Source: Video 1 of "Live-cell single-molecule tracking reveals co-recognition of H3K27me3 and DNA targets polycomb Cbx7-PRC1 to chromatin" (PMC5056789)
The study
The authors label individual Cbx proteins in living mouse embryonic stem cells, track them, and ask how they move in the nucleus and what targets them to chromatin, using mutant cell lines and altered proteins.

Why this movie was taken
It is one of two control movies used to validate the tracking method; the other shows HaloTag carrying only a nuclear localization sequence. Here wild-type (PGK12.1) cells stably express the histone H2A fused to HaloTag, sparsely labelled with the fluorescent ligand JF549. Spots (shown in green) report labelled H2A-HaloTag molecules. Single panel, inclined-illumination (HILO) microscopy, a two-dimensional projection of three-dimensional motion. Exposure is 30 ms per frame with no dark interval; 500 frames, with a printed clock running from 0 to 14970 ms. Scale bar 2 µm. The nucleus is not outlined, and the paper does not identify the larger bright patch at the upper right.

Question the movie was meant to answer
How do individual H2A molecules move in the living cell over tens of milliseconds to seconds, and do they all behave alike?

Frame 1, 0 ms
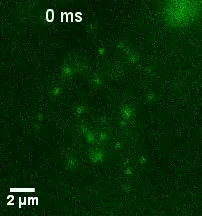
In this mouse embryonic stem cell, H2A-HaloTag competes with native H2A for places in chromatin. Two H2A-H2B dimers flank the H3-H4 tetramer in each nucleosome, with DNA wrapped around the whole. From other work, most core histone is locked into nucleosomes and moves only as the chromatin fibre jiggles, while a minority, newly made or evicted by transcription and remodelling, travels with chaperones through the nucleoplasm. Incorporated H2A should therefore stay near one place for seconds, whereas unincorporated H2A could cross a micrometre or more within a few 30 ms exposures. That contrast makes H2A a reference for chromatin-bound behaviour, against which Cbx binding can be judged.

At this moment roughly twenty labelled H2A molecules or small groups are scattered over a region about 9 by 13 µm, plausibly one nucleus, although its edge is unmarked. They are sparse because few molecules carry JF549, so the dark space between them is probably filled with unlabelled chromatin. Some spots are compact, as expected for nearly stationary, in-focus H2A; others are broader or elongated, which could mean movement during the exposure, neighbouring molecules or defocus. One frame cannot separate bound from free H2A; persistence in the coming frames can. The large bright patch outside this group remains unidentified.

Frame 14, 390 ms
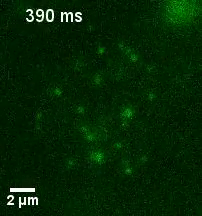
Most of the labelled H2A behaves as if locked into nucleosomes. Around twenty of the molecules or small groups seen at the start are still recognisable after 390 ms, within roughly 0.1-0.2 µm of where they began. A freely diffusing protein of this size, at a few µm²/s, would typically have travelled a micrometre or more, so these H2A molecules are probably held by DNA and neighbouring nucleosomes. Their small shifts fit local chromatin jiggling plus localisation error. The two broad, bright spots also stay put, so their width more likely reflects several labelled H2As or defocus than rapid movement.

Not every H2A persists: one in the lower centre fades into haze by 180 ms, and another at the upper left, still visible at 330 ms, is gone by 360 ms. Dye bleaching or blinking, motion out of focus, or release could explain either loss.

Shorter stays occur too. Near the upper left, an H2A signal appears by about 60-90 ms, holds until 240 ms and vanishes; after one dark exposure a similar one lights up about 0.6 µm away, holds for roughly 100 ms and is gone by 390 ms. One molecule touching chromatin at two sites would do this, but so would two dyes blinking. No fast movement is followed here.

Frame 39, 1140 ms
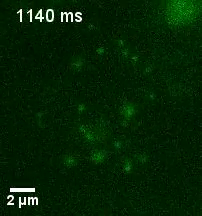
Chromatin still holds most of the labelled H2A: after more than a second, most molecules or small groups remain within about 0.3 µm of their starting places, and the row of three near the nuclear top keeps its arrangement. Displacement has grown little although the elapsed time has nearly tripled, as expected if each nucleosome jiggles on a tethered fibre rather than diffusing freely.

Two H2A signals vanish. The one at the left shifts by roughly 0.2 µm, stays compact to 630 ms and drops away at about 660 ms; another in the upper centre stays in place until about 930 ms and then goes dark. Neither is seen travelling away, so JF549 bleaching or blinking is probable, though rapid release or movement out of focus remains possible.

One H2A signal moves the other way: a faint, broad patch at the upper left brightens from about 840 ms without changing place, as though its stretch of chromatin were drifting toward the focal plane.

The haze in the lower centre also lingers in one place, so it is more likely bound H2A out of focus than mobile H2A.

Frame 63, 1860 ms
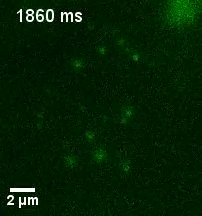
Chromatin keeps its surviving H2A in place while labelled molecules drop out one by one. About sixteen molecules or small groups, several of them dim, now lie within roughly 0.2 µm of where they were 720 ms ago, so their motion remains confined, as expected for nucleosomes on a tethered fibre.

Six H2A signals vanish: one in the lower centre at about 1230 ms, two at the right at about 1320 and 1620 ms, one left of the lower centre at about 1470 ms, a dim one at the upper right by 1860 ms, and one left of centre that stays sharp to about 1830 ms. None is seen moving away, which favours JF549 bleaching over frequent exchange; release or defocus is still possible for any one.

Two H2A signals are gained. The broad upper-left patch brightens further and tightens in place into a compact spot, as a nucleosome would when its fibre carries it into focus. A dim one appears at the lower left at about 1380 ms and stays put, perhaps by dye recovery; capture of free H2A cannot be excluded.

The lower-central haze holds its position to 1710 ms and is gone by 1740 ms, which fits one out-of-focus bound H2A bleaching. The bright right-central spot loses half its signal in one step at about 1230 ms without moving, as expected if two labelled H2As sat there and one bleached.

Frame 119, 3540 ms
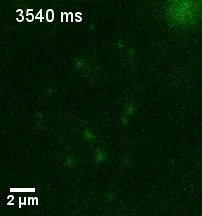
Nucleosomes still hold the surviving H2A, now for more than 3.5 s, while a few H2A molecules move far faster between them. The lower trio, the upper-left molecule and the right-central pair all lie within about 0.2 µm of where they were 1.7 s ago, confinement that suits a tethered chromatin fibre better than slow diffusion.

The mobile population can now be followed briefly. At 2400 ms an H2A signal appears near the upper member of the lower trio, lies about 1.4 µm away one exposure later, and is gone by 2490 ms. From 3210 to 3390 ms two signals cross the lower centre in steps of roughly 0.5-1.5 µm per 30 ms, some smeared along their path. Steps of that size mean diffusion at several µm²/s, as expected of H2A that is not in nucleosomes, perhaps carried by a chaperone. The two paths come close, so which molecule is which could be swapped.

Three more bright bound signals are lost: the left one of the upper row at about 2550 ms, one at the lower right at about 2910 ms, and the rightmost of the row at about 3300 ms. The signal left about 0.6 µm from that last one matches a dimmer neighbour visible earlier, so it need not mean a jump. JF549 bleaching remains likeliest.

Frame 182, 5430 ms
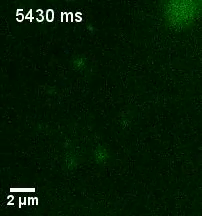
Chromatin still anchors the surviving H2A, and one molecule now shows that a lost signal need not mean a lost histone. The upper-left H2A is bright at 5010 ms, dark from 5040 ms, and back at full brightness at 5190 ms within about 0.1 µm of its old position. So abrupt an off and on, about 150 ms apart, is most simply JF549 blinking on one nucleosome-bound H2A; a drift out of focus would be more gradual, and release and replacement at the same spot is unlikely.

Other signals go dark without moving away: the upper member of the lower trio at about 3700 ms, the upper of two at the left at about 3780 ms, the upper of the right-central pair at about 3930 ms, and the last two of the upper row at about 4350 and 4950 ms. The lower right-central molecule and the two remaining trio members stay within roughly 0.2 µm, extending confinement past 5 s. The left trio member dims and broadens smoothly from about 4.5 s, as if its chromatin were sliding out of focus. Diffuse signal below the upper row at 4500 ms could be mobile H2A, but has no traceable path.

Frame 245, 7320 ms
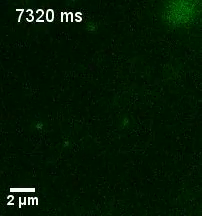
Chromatin holds four compact H2A signals within about 0.2 µm over another 1.9 s: one near the nuclear top, one at the left, one in the lower left and the right-central molecule. This again fits nucleosomes on a tethered fibre. The left and lower-left signals are faint at 5430 ms and clearer later in the same places. Dye fluctuation, or small axial movements of chromatin through the focal plane, could do this without any exchange of H2A.

The broader signals are lost. The upper-left one, the molecule that blinked, goes dark at about 5820 ms and does not return. Of the two remaining lower-trio members, the left has faded smoothly while spreading and is gone by about 6210 ms, which fits chromatin carrying it out of focus; the right dims in steps, as several dyes bleaching in turn would make it, and vanishes soon after 6400 ms. A fainter H2A between the left and upper-left sites, in the same place since the start, sharpens near 6 s and then drops out at about 6510 ms.

At 6060 ms, a compact signal at the upper right and a diffuse one above the right-central molecule are absent from the views 300 ms away. Either may be mobile H2A, but neither path is traceable.

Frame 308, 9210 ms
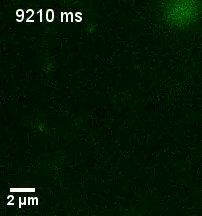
Bound and free H2A are both on view. Chromatin holds four clear H2A signals at the start of this interval; the lower-left one is lost at about 8370 ms and the right-central one at about 8580 ms. Each shifts only about 0.2-0.3 µm before vanishing, so bleaching is likelier than an observed release. The top and left H2As stay confined.

An H2A signal also appears at the upper left at 7800 ms, reaches full brightness within two exposures, and is held within about 0.2 µm to 9210 ms as it weakens. That steadiness suggests nucleosome-bound H2A. The sudden onset argues against chromatin drifting into focus and for a dye leaving a dark state or a fast H2A being caught, and no approach is seen. It lies about 2.4 µm from the H2A that blinked earlier, so it is a different molecule.

Mobile H2A can be followed twice. From 7770 to 7860 ms a broad signal crosses the lower part of the nucleus in steps of about 0.8-1.6 µm per exposure, close to the lower-left bound H2A, which does not move. From 8820 to 8910 ms another wanders through the upper centre by about 0.8-1.3 µm at a time. Such steps imply several µm²/s or more, against about 0.06 µm per exposure for the bound molecules.

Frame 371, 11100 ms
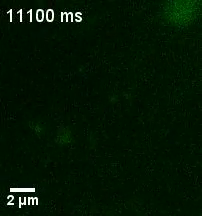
Chromatin still confines the H2A we can see, but which molecules are visible is turning over. The left H2A stays compact throughout, shifting gradually by only about 0.3 µm in 1.9 s, as expected if its stretch of fibre moves slowly. The top H2A, in place since the start of the movie, vanishes abruptly at about 9840 ms, probably by bleaching; it was held within roughly 0.2 µm for nearly 10 s. The upper-left one broadens from 9840 ms without travelling and is gone by about 11000 ms, which suggests a nucleosome drifting out of focus.

Two H2A signals become clear. The one in the centre is not an arrival: a weaker signal has been at that spot since about 6 s, and at about 9870 ms it brightens and sharpens there, as chromatin moving into focus would make it. For a few exposures around 9870-9990 ms, diffuse or moving signal lies beside it, probably mobile H2A passing close by. The other, broad and about 2.4 µm from the left molecule, rises over roughly 100 ms from 10260 ms and stays put. A dye recovering slightly out of focus fits best; capture of free H2A is possible, but no approach is seen.

A diffuse signal at the right, seen only at 10800 ms, may be mobile H2A.

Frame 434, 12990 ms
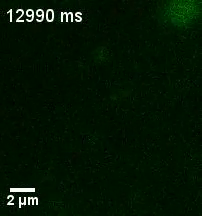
Chromatin still confines the visible H2A, though hardly any labelled molecules now report it. The central H2A stays within roughly 0.3 µm through 12990 ms, dimming and blurring at times, as expected in a nucleosome. The left H2A, lit in one place since the start of the movie, goes dark at about 11490 ms; its broad neighbour, about 2.4 µm away, follows abruptly 60 ms later. Their separate drops, with the central H2A and a faint H2A beside the broad one unaffected, fit two dyes bleaching by coincidence better than chromatin shifting out of focus together.

A broad H2A signal appears within one exposure at 12330 ms in the upper centre and stays within about 0.2 µm to 12990 ms, suggesting bound H2A slightly out of focus. So sudden a start favours dye recovery over slow axial motion; new binding is possible.

A faint H2A left of the upper centre also stays in place throughout. It lies nearly 3 µm from the upper-left H2A lost before, so it is a separate molecule, and it has been there since about 7 s.

Short-lived signals near the upper centre at 11670-11730 ms change place by a micrometre or more between exposures, probably mobile H2A; another near the bottom at 12360 ms is equally brief.

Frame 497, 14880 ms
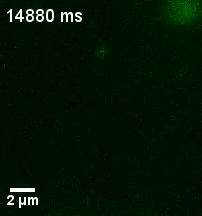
Chromatin still confines the last clear H2A signals as the recording nears its end. The upper-centre H2A is diffuse to 13620 ms, then sharpens and brightens in place at about 13650 ms and stays within about 0.3 µm. Having held its site for about 2.5 s, it is probably nucleosome-bound, with its fibre moving axially through focus.

The central H2A flickers, nearly invisible in single exposures such as 14250 ms, yet keeps its site until about 14730 ms and is then lost. Blinking, few photons or axial motion of one bound H2A fits better than repeated release and capture, and counting its fainter phase it has stayed confined for nearly 9 s. The faint H2A left of the upper centre drops out at about 13860 ms, after some 7 s in place.

From 13770 to 13830 ms a smeared signal shifts about 1 µm between these two upper sites, in steps of 0.5-0.6 µm. The faint H2A seems still present beside it, so this is probably a mobile H2A passing rather than one being released. A diffuse signal at the right at 13320 ms is brief and could also be mobile.

Across the movie chromatin-bound behaviour dominates, with a fast minority that can be followed for only a few exposures. Bleaching and blinking mean that signal lifetimes here cannot be read as H2A residence times.

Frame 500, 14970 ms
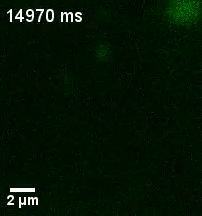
Chromatin still holds the upper-centre H2A in the last exposures. It stays within about 0.1 µm over 90 ms, while its signal changes from a tight core to a broader patch. This could be its nucleosome shifting slightly out of focus, though few photons in each 30 ms exposure would give a similar change. The central H2A does not return.

A further candidate for mobile H2A appears nearly 4 µm away. A faint signal roughly 2 µm long, not clear at 14910 ms, appears at 14940 ms and is weaker and about 1 µm lower at 14970 ms. A protein diffusing at several µm²/s would cover about that distance between exposures and smear during each, so this may be unincorporated H2A crossing the focal plane. On its own, two faint, shapeless signals make no reliable track, but the size of the shift matches the fast paths followed earlier. The answer stands: H2A is mostly chromatin-bound, with a mobile minority glimpsed for a few exposures at a time.

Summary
Chromatin holds most H2A nearly still, while a minority of H2A crosses the nucleus fast. From other work, H2A pairs with H2B inside nucleosomes, so incorporated H2A moves only as its tethered fibre jiggles, while chaperoned H2A diffuses. In this embryonic stem cell, just over twenty labelled molecules or small groups are visible at 0 ms, and around twenty stay within 0.1-0.2 µm over 390 ms. About sixteen remain at 1860 ms. Labelled molecules then disappear, mostly in place: four clear signals remain at 7320 ms, beside several faint ones, and one at 14970 ms. The top and left H2As keep their sites for about 10 and 11 s. JF549 bleaching probably explains most losses. Some signals return or newly appear: one at the upper left blinks off for about 150 ms from 5040 ms and returns, different molecules light up suddenly at the upper left at 7800 ms and in the upper centre at 12330 ms, and others sharpen slowly in place. Dye blinking and chromatin moving through focus explain these; new incorporation cannot be excluded. Between the bound molecules, short-lived signals move about a micrometre per exposure, most clearly at 3210-3390, 7770-7860 and 8820-8910 ms, and are probably unincorporated H2A.

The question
The movie shows two behaviours. Bound H2As typically shift about 0.06 µm in 30 ms, including localisation error, and only about 0.18 µm in 3 s, so a hundredfold longer wait gives a threefold larger shift. This is the restricted, subdiffusive motion seen for nucleosomes in living mammalian cells (PMC5072619). Mobile H2As step about 0.5-1.5 µm in 30 ms, several µm²/s or more. Sudden short-lived signals are frequent within the nucleus and absent beside it, so noise does not explain them. In the companion movie of HaloTag with only a nuclear localization sequence, about 23% of spots have a spot within 0.3 µm of the same place 300 ms later, against about 83% here.

So H2A molecules do not all behave alike, but the proportions cannot be read by eye: fast molecules smear, leave focus within a few exposures, and can be confused where paths cross. Another study from the same system, fitting many tracks, put the bound share of H2A-HaloTag near 82% (PMC5970213). Bleaching and blinking prevent measuring residence times.

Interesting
1. The late upper-centre H2A, lit from 12330 ms, lies within about 0.2 µm of the left member of the upper row, lost at about 2550 ms. One H2A may have stayed in place while its dye was dark for about 10 s. Confidence is low, since a chance overlap with one of some thirty earlier sites is possible. Measuring JF549 dark times in fixed cells would test this.

2. Several bound H2As (top, left, lower left, centre) brighten slowly in place over about 4-8 s, while the left member of the lower trio broadens and fades over 4.5-6.2 s. A slow axial drift of part or all of the nucleus through the focal plane would bring some sites in and take others out. Confidence is moderate. Three-dimensional tracking, or a fixed cell filmed the same way, could tell.

3. The upper-left H2A at 7800 ms switches on within two exposures and then stays bound-like for about 3 s, at a time when mobile H2A is crossing elsewhere in the nucleus. It may be a capture event, but a dye leaving a dark state looks the same. Confidence in capture is low. Comparing the rate of such sudden starts in living and fixed cells would separate the two.

